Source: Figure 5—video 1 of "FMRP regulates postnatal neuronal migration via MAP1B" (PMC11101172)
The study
FMRP, the RNA-binding protein missing in fragile X syndrome, has many mRNA targets, including the one for the microtubule-associated protein MAP1B. The authors film young neurons in the mouse rostral migratory stream (RMS), the route from the ventricular/subventricular zone to the olfactory bulb, and test what FMRP and MAP1B do in their movement.

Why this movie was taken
It tests the effect of lowering MAP1B in neurons lacking FMRP. Fmr1-null pups were electroporated at postnatal day 2 with a plasmid carrying GFP and an interfering RNA against Map1b; green marks electroporated cells only, and unlabelled neighbours are not visible. Acute sagittal slices (250 µm, P6–P10) were imaged by confocal or two-photon microscopy, one frame every 3 min. Single panel; the printed clock runs from 0 to 180 min. Scale bar 50 µm. The white arrow in the first frame is not explained; it may mark the direction towards the olfactory bulb (unsure).

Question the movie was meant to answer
How do Fmr1-null neurons carrying the Map1b interfering RNA move in the RMS: how fast, with what pauses and nuclear jumps, and along what paths?

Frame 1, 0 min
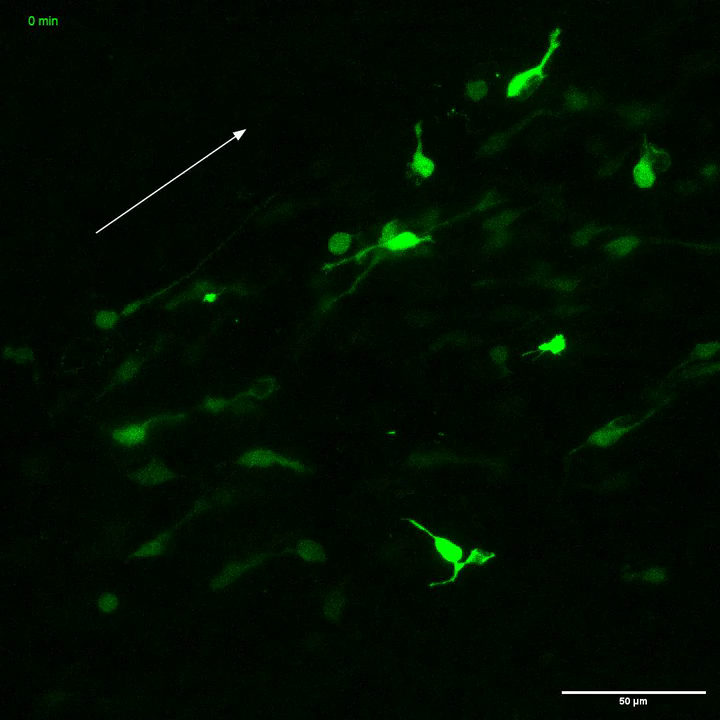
These are neuroblasts migrating through the postnatal RMS toward the olfactory bulb, normally crawling along one another in chains. At this age they do so without the astrocyte tube and vessel scaffold that wrap the adult stream, which assemble only weeks after birth (PMC9910579). Each extends a leading process, and in such neurons the centrosome typically moves into a swelling ahead of the nucleus; microtubules and dynein then pull the nucleus forward while actomyosin pushes from behind, so the cell advances in jumps separated by pauses. MAP1B binds and tunes those microtubules. FMRP normally binds Map1b mRNA and is generally thought to restrain its translation; MAP1B is raised in FMRP-deficient cortical neurons (PMC10293283), so Fmr1-null neuroblasts should carry excess too. The interfering RNA tests whether lowering it changes their movement. GFP reports which cells took up the plasmid, not how much MAP1B remains.

At the start, many labelled neurons are already polarized, with spindle-shaped somata and a leading process, and most lie roughly along the arrow, probably the stream's axis. Polarity is not uniform: a few somata are round with no visible process, two send short processes across the stream, and one bright cell has several branches, perhaps exploring or not a typical migrating neuroblast. Dim cells may lie deeper or carry less plasmid. A single frame shows polarity, not speed, pauses or even direction of travel.

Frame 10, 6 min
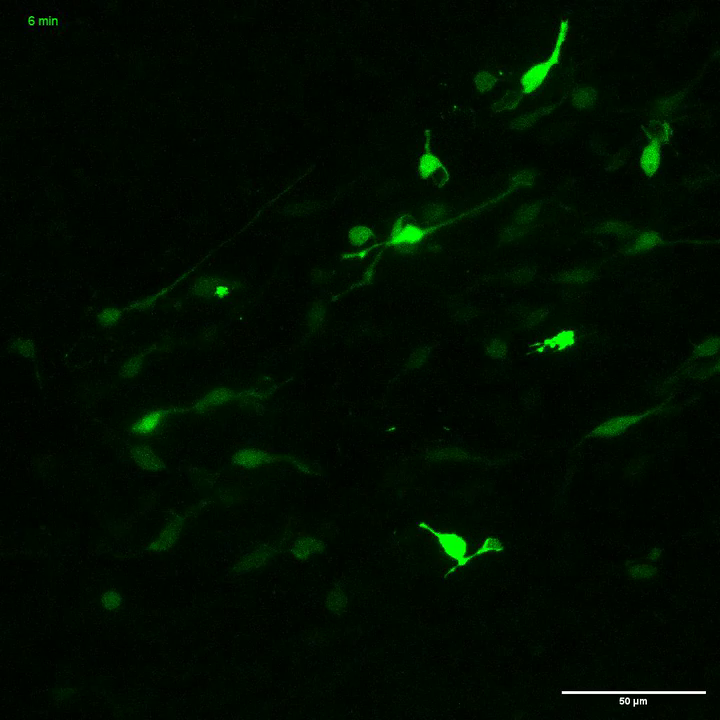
The neurons are migrating out of step: some nuclei jump while others pause and their processes remodel. After allowing for a shared tissue drift of 1–2 µm, one soma near the rear of the field holds still for about 3 min, then advances roughly 5 µm along the arrow, as expected when dynein and actomyosin move a nucleus in a burst. The brightest neuron at the front also moves forward, leaving a thin membrane pocket behind it.

The soma bearing the longest process barely moves, while a swelling in that process shifts forward and its faint tip reaches about 14 µm farther, though focus may exaggerate this. The centrosome may be in that swelling, but GFP cannot show it. The branched cell also stays put and shortens two arms.

One soma I listed as round and processless has moved about 6 µm, so roundness does not mean unpolarized; its leading process may lie out of plane. Two intervals cannot show what lowering MAP1B changed.

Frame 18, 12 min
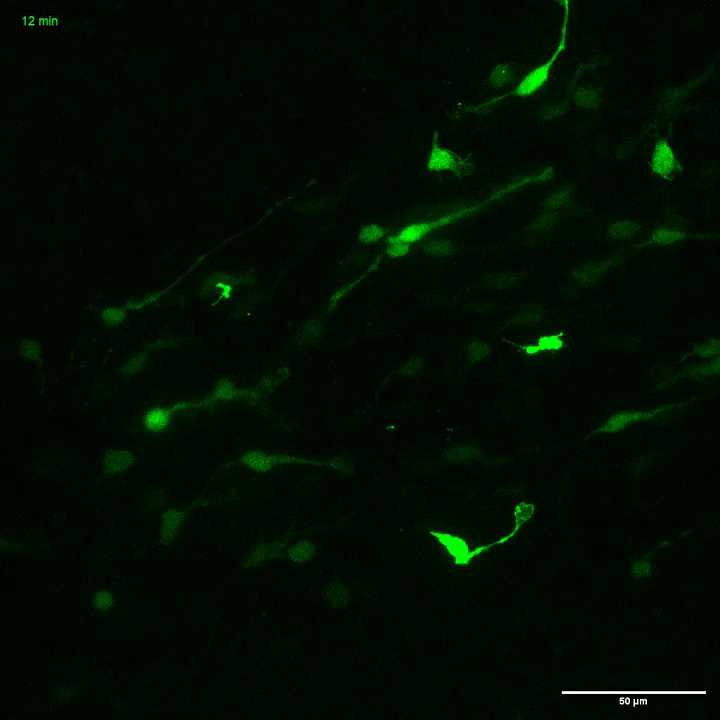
The neuroblasts are mostly remodelling their processes between nuclear moves, and traffic is not one-way. In the bright three-armed neuron one branch wins: its arm along the arrow extends about 17 µm behind a veil-like growth cone while a second arm disappears and a third shortens, yet the soma barely moves. Microtubules probably stabilise in the winning arm as unsupported arms collapse. The cell ahead with the long, thick leading process also advances its tip about 8 µm over a nearly stationary soma and loses a rear arm.

A dimmer soma carries its nucleus about 7 µm forward, whereas a faint round one moves about 9 µm against the arrow in two steps, and two others shift 5–6 µm the same way. Not all normal RMS neuroblasts head for the bulb either (about 70% did in control slices of similar age, PMC4324876), so I cannot attribute this to lowered MAP1B. The swelling noted earlier in the longest thin process stays just ahead of its soma, and the nucleus has not yet followed; a wait of a few minutes neither supports nor rules out a centrosome there.

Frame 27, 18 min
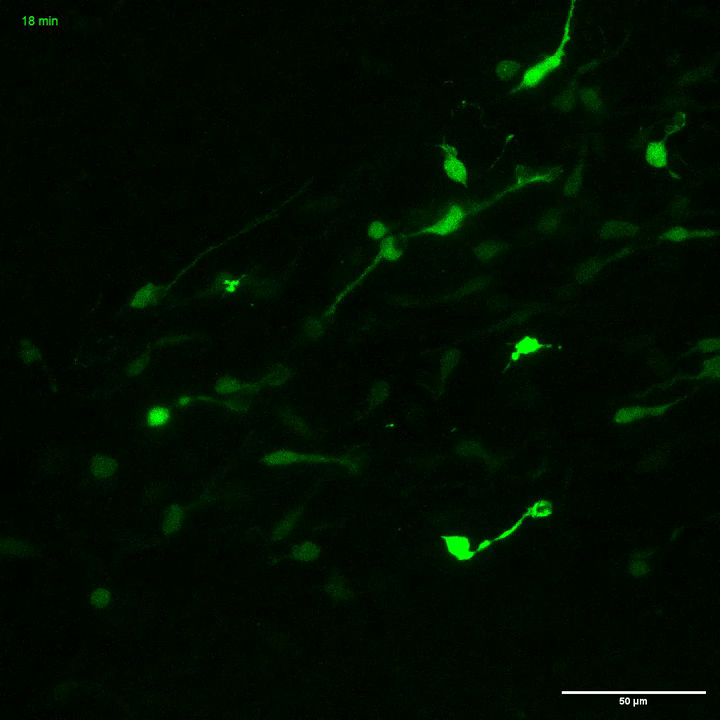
Several neurons that had already built leading processes now bring their nuclei up, so extension and nuclear jump come in sequence. The soma with the longest process advances about 13 µm, most of it in the first 3 min, into the place where its swelling had been, while the process tip hardly moves. The neuron with the thick leading process moves its soma about 14 µm in two equal steps, elongating and then compacting with a tapered rear, as its tip gains only 4 µm. This is what dynein pulling on perinuclear microtubules, with actomyosin squeezing behind, would produce. A centrosome in the swelling would fit, but remains unseen.

The rear is released too: the neuron at the front withdraws nearly 20 µm of trailing process, mostly after 15 min, as its soma moves about 5 µm. The three-armed neuron's growth cone collapses, then reopens about 6 µm farther on, its nucleus still paused. These neurons can complete jumps, but without controls MAP1B's contribution is unknown.

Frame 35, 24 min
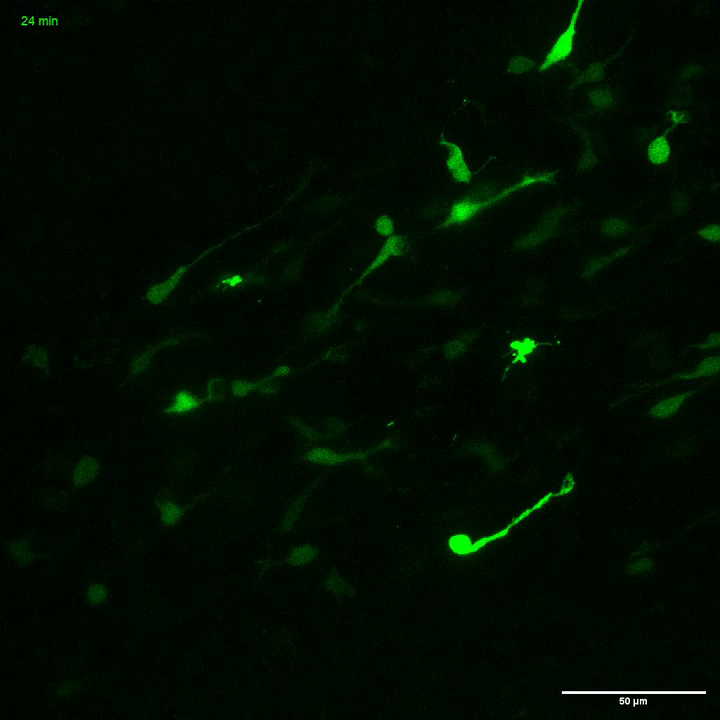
The neuroblasts are now mostly in the nuclear-translocation phase, but with different rhythms. A bright, round soma near the rear stays almost still for 3 min, then jumps about 9 µm along the arrow, gaining a tapered rear behind and a small veil just ahead. Its round shape was therefore a pause. The taper fits actomyosin contraction behind the nucleus, though dynein pulling from ahead could also contribute. The long-process neuron also waits, then stretches its soma forward into the base of its process, about 6 µm overall. Two others, one below the middle of the field and one near the front, travel about 15 and 12 µm, moving in both 3-min steps, so not every advance includes a full pause.

The formerly three-armed neuron extends its winning arm another 13 µm while its rounded soma stays put: microtubule-supported outgrowth continues, still uncoupled from nuclear movement. Meanwhile, a faint round soma backs up about 6 µm, probably continuing the reversal noted earlier.

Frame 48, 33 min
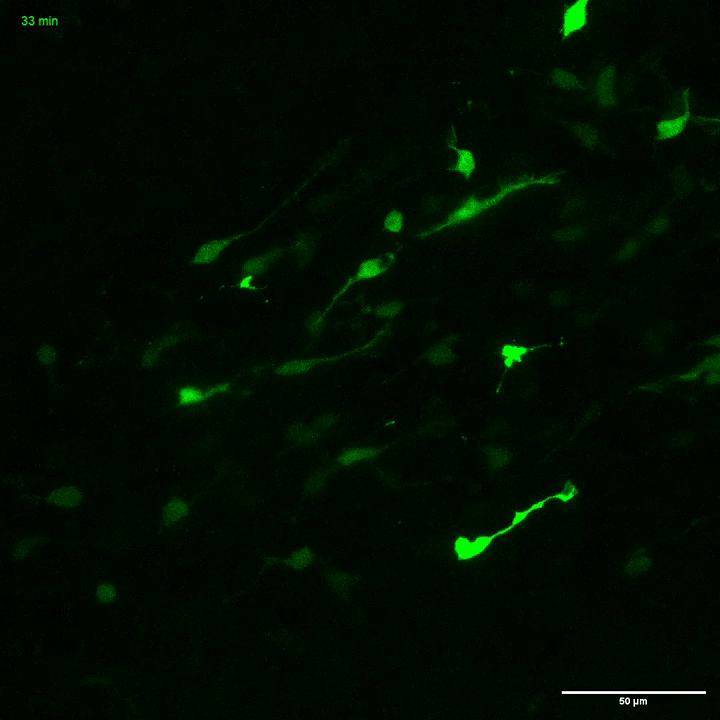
The neurons alternate nuclear movement with process building, and polarity rather than stream position seems to set each cell's direction. After allowing for 2–3 µm of shared drift, the long-process neuron shows a clear saltatory cycle: its nucleus jumps roughly 8 µm, pauses for 3 min, then jumps over 10 µm. Ahead of another soma, a swelling present at 24 min is where that soma arrives by 30 min, as expected if dynein pulls the nucleus toward a centrosome there, though neither is labelled.

Reversal here is polarized migration: a neuron whose main process points against the arrow moves its soma about 12 µm that way, mostly in the first 3 min, leaving a membrane loop behind. A faint cell also backs up about 12 µm and now points a thin process backward.

The rear neuron that jumped earlier pauses as its veil becomes a short leading process. The formerly three-armed neuron's tip stalls while its soma widens into the process base, perhaps preparing a nuclear jump. MAP1B's contribution remains untestable without controls.

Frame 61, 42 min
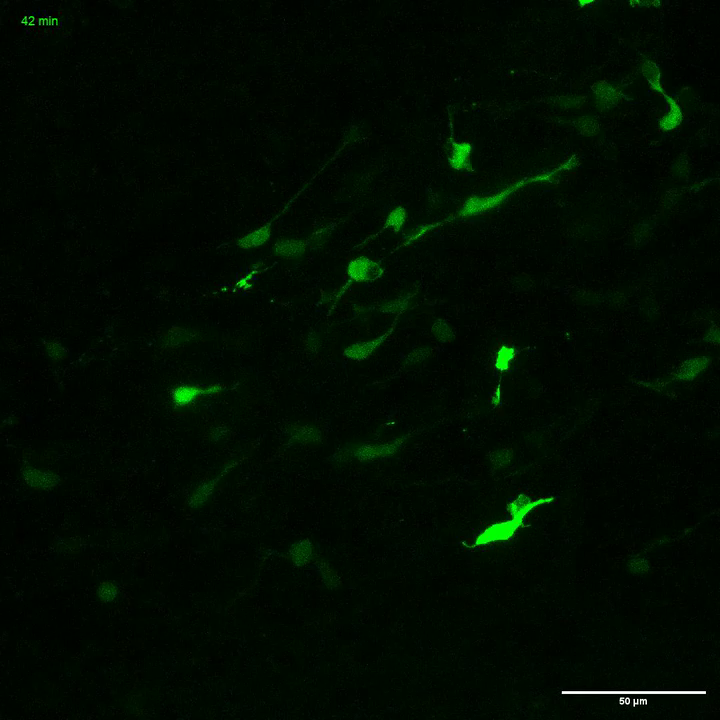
The neuron that first let one of its three arms win finally moves its nucleus, supporting my guess that widening at the process base was preparation. Its soma stays near its place until 36 min, then advances about 10–13 µm by 42 min in two successive steps, while the process tip pulls back several µm and a thin rear remnant trails. The process is thus consumed by the jump, as expected if dynein and actomyosin bring the nucleus up along existing microtubules.

Two others also pause before jumping: the longest-process neuron gains about 16 µm with little tip advance, and a neuron with a curved process covers over 20 µm in the last 6 min. A round soma near the rear becomes a spindle and moves about 11 µm in the last 3 min, so roundness was again a pause.

Reversal can stall too: the backward-pointing neuron rounds up and shortens its process, while a faint cell backs up another 11 µm. The compact branched cell drops one arm and shifts only a few µm.

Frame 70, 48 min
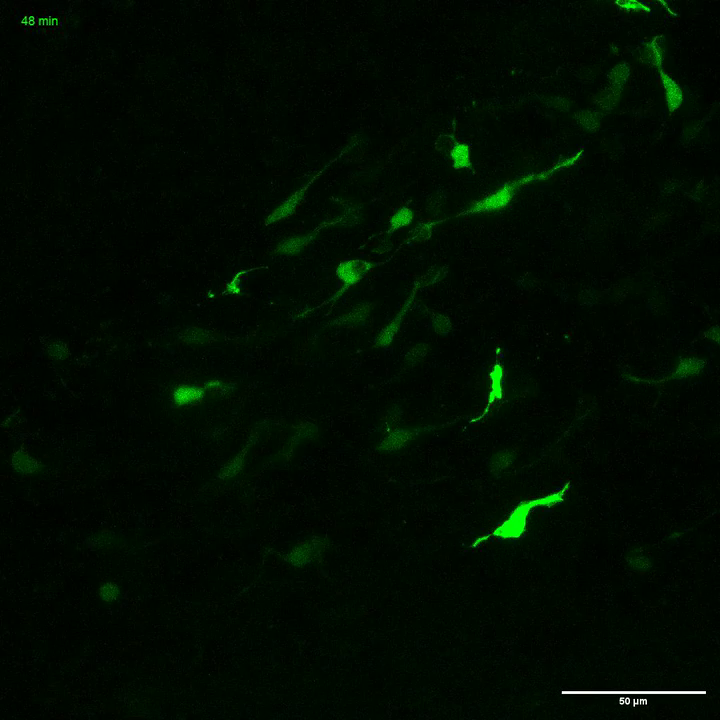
Several neurons convert established processes into soma advance, though not all in the same direction. Near the middle of the field, a compact bright cell has a swelling in a thin process pointing obliquely rearward. By 45 min it is two-lobed, and by 48 min the lobes have merged about 9 µm from its old position, with a new thin process ahead and a bead behind. Its cytoplasm has moved into the swelling, perhaps squeezed by actomyosin; each lobe is only about 3–4 µm wide, narrower than the 5–6 µm of neighbouring somata, so whether a nucleus went with it is unknown.

The longest-process neuron stretches first, then releases its rear by about 9 µm, over a fixed tip. The curved-process neuron instead extends its tip about 10 µm while its soma advances about 11 µm, so outgrowth and translocation can overlap.

The stalled backward-pointing neuron resumes: its process forks by 45 min, then one branch dominates, reaching about 12 µm farther back while the soma follows by 4 µm. That stall was a pause, not a loss of reversed polarity.

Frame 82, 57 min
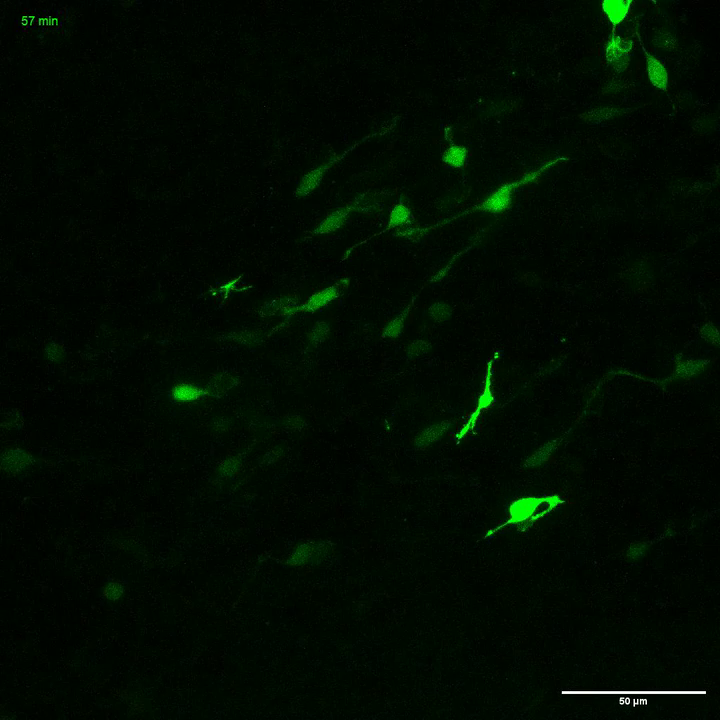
The neuroblasts keep cycling between process building and nuclear jumps. A dim neuron behind the middle of the field moves about 5 µm along the arrow, slows to about 3 µm, then moves 5 µm again. A round one ahead of it first builds a long process, then brings its soma forward about 13 µm in the last 3 min. That process now meets a rear process of the cell ahead, possibly chain contact, though they may only overlap in depth.

The curved-process neuron extends its process about 20 µm, with a swelling some 24 µm ahead of a nearly still soma. The backward-pointing neuron completes its cycle: after a brief pause, its soma follows the dominant branch about 13 µm in 6 min. A bright neuron also enters at the front, pointing a growth cone backward.

The compact bright cell is now stretched thin, its widest part only about 4 µm and narrower than neighbouring somata, so it still shows no clear place for an ordinary nucleus. MAP1B's contribution still needs controls.

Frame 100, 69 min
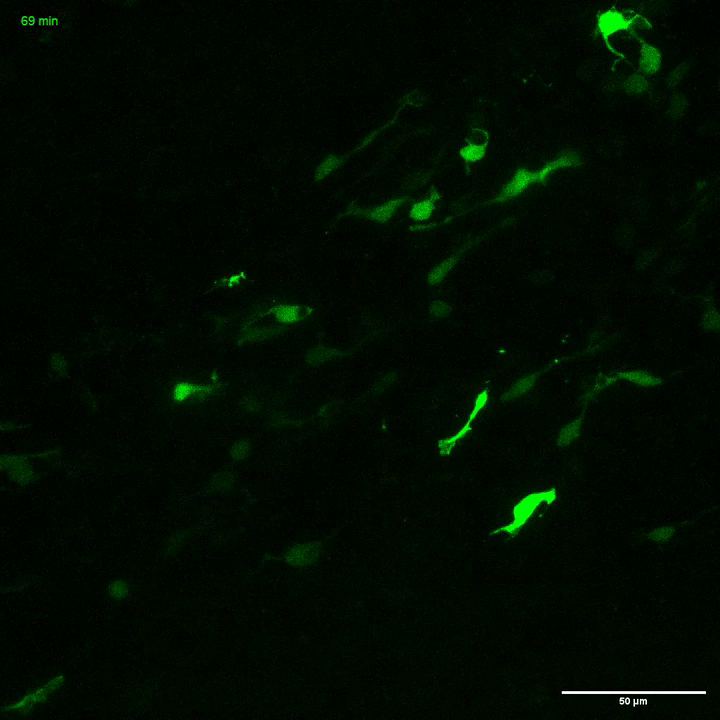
The curved-process neuron, which had built a swelling far ahead of a nearly still soma, now closes that gap. Its soma creeps 4–5 µm per frame, then jumps about 13 µm in the last 3 min, landing near where the swelling was at 57 min. That repeats the pattern expected if dynein pulls the nucleus toward a centrosome there, though other organelles could fill the swelling. The neuron with the thick leading process behaves similarly: its soma waits until 66 min, then advances about 7 µm while the process ahead thickens. The longest-process neuron does the reverse, gaining about 11 µm by 63 min and then pausing. A nearby round soma barely moves, so these jumps are not tissue drift. A dim neuron instead keeps moving, covering roughly 34 µm in 12 min as it passes the bright thin cell.

Polarity also flips. One neuron withdraws its long backward process by 63 min, sprouts forward protrusions, then moves its soma forward. The thin cell does the opposite, retracting its forward end about 12 µm, leaving fragments, and splaying a growth cone rearward.

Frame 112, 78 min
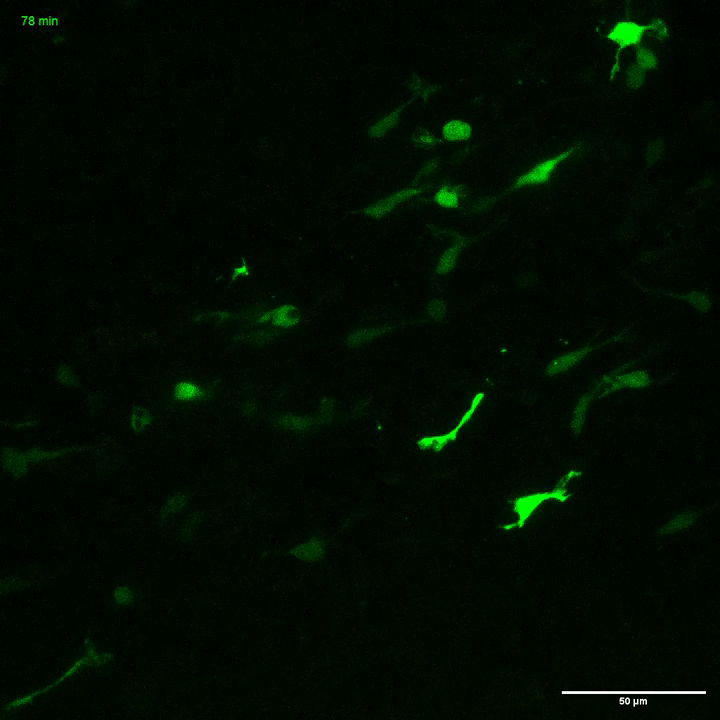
Nuclear jumps along already built processes dominate this interval. The neuron that began with the longest process, now rearmost of the group ahead of the field's centre, ends its pause: it creeps about 3 µm by 72 min, leaps about 15 µm by 75 min, then adds about 6 µm, while its tip gains only about 4 µm. It has now covered nearly 120 µm along the arrow since the start, by repeated jumps of this kind. Its process is consumed, as expected if dynein and actomyosin move the nucleus along existing microtubules. The dim neuron I described as moving continuously past the thin cell holds still until 72 min, then advances about 18 µm, so it pauses too.

Elsewhere, neurons explore. One splits its leading process into a fork, one branch bending backward; the brightest soma stays nearly in place as its blunt front becomes a branched tip about 10 µm farther out. A looped neuron loses its loop, shifts about 9 µm across the stream and rounds smoothly, perhaps pausing or entering mitosis; without a chromatin marker I cannot say. The thin cell still extends rearward, supporting its reversal.

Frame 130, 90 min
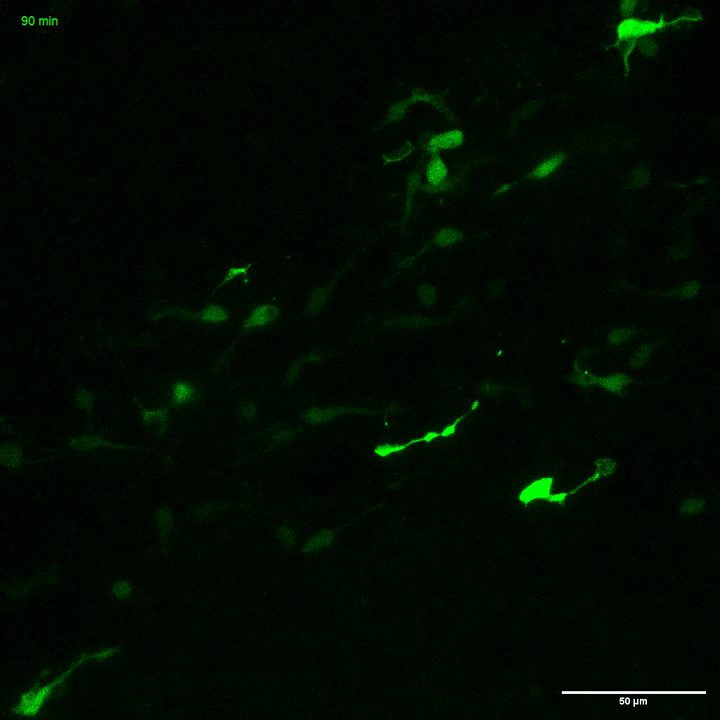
The neurons are mostly selecting and extending processes, with fewer clear nuclear jumps. The neuron that began with the longest process moves about 6 µm more by 81 min and then almost stops; its forked leading process becomes a single arch curling away from the stream's axis, so it may have lost its direction.

The bright neuron ahead of the field's centre withdraws its rear arms by 87 min, compacts its soma and sends one thin process about 10 µm farther, ending in a veil-like growth cone; its soma shifts only about 6 µm. The brightest front neuron likewise extends its tip about 13 µm over a slower soma. Microtubules probably support these arms, but are unlabelled.

The forked neuron near the centre advances about 6 µm by 81 min, loses its fork and by 90 min has a rear-pointing process, either trailing or a new reversal. Behind the centre, two overlapping neurons separate, one probably moving its nucleus rearward along an existing process.

The smoothly rounded cell elongates without visible division, so a pause now looks likelier than mitosis. The thin cell extends about 14 µm rearward but its front barely retracts, so it stretches into beads; it may be migrating abnormally, stressed or lacking a nucleus.

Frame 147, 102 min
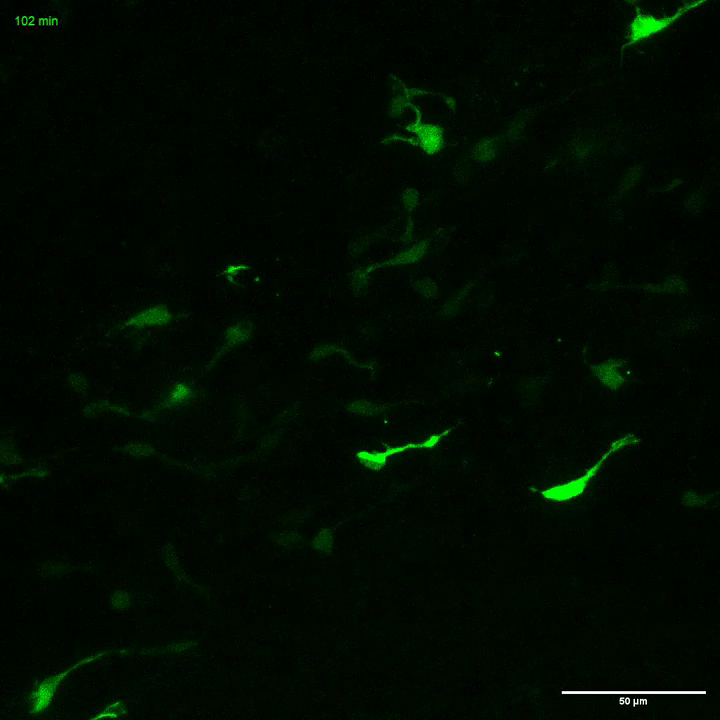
Much of the nuclear traffic behind the field's centre now runs rearward, using the same machinery as forward migration. The two neurons that separated there both migrate against the arrow: one soma travels about 21 µm along its rear process in two bursts with slower movement between, and the other about 10 µm. A neuron ahead of them waits until 99 min, then draws its soma about 13 µm backward while its process tip stays nearly fixed, as expected if dynein and actomyosin move the nucleus along an anchored process.

The bright neuron ahead of centre starts moving its soma while its growth cone splays in place. The cone then narrows and advances about 10 µm by 99 min, and the cell becomes a spindle. The rearmost bright neuron instead extends its process about 25 µm, with little soma movement.

In the branched group near the front, two bright somata about 12 µm apart slide together and by 96–99 min overlap as if they were one cell.

The thin cell finally retracts its front about 8 µm, merging beads and re-splaying its rear end; persistent rearward polarity now looks likelier than simple fragmentation. Without controls, these reversals cannot be attributed to lowered MAP1B.

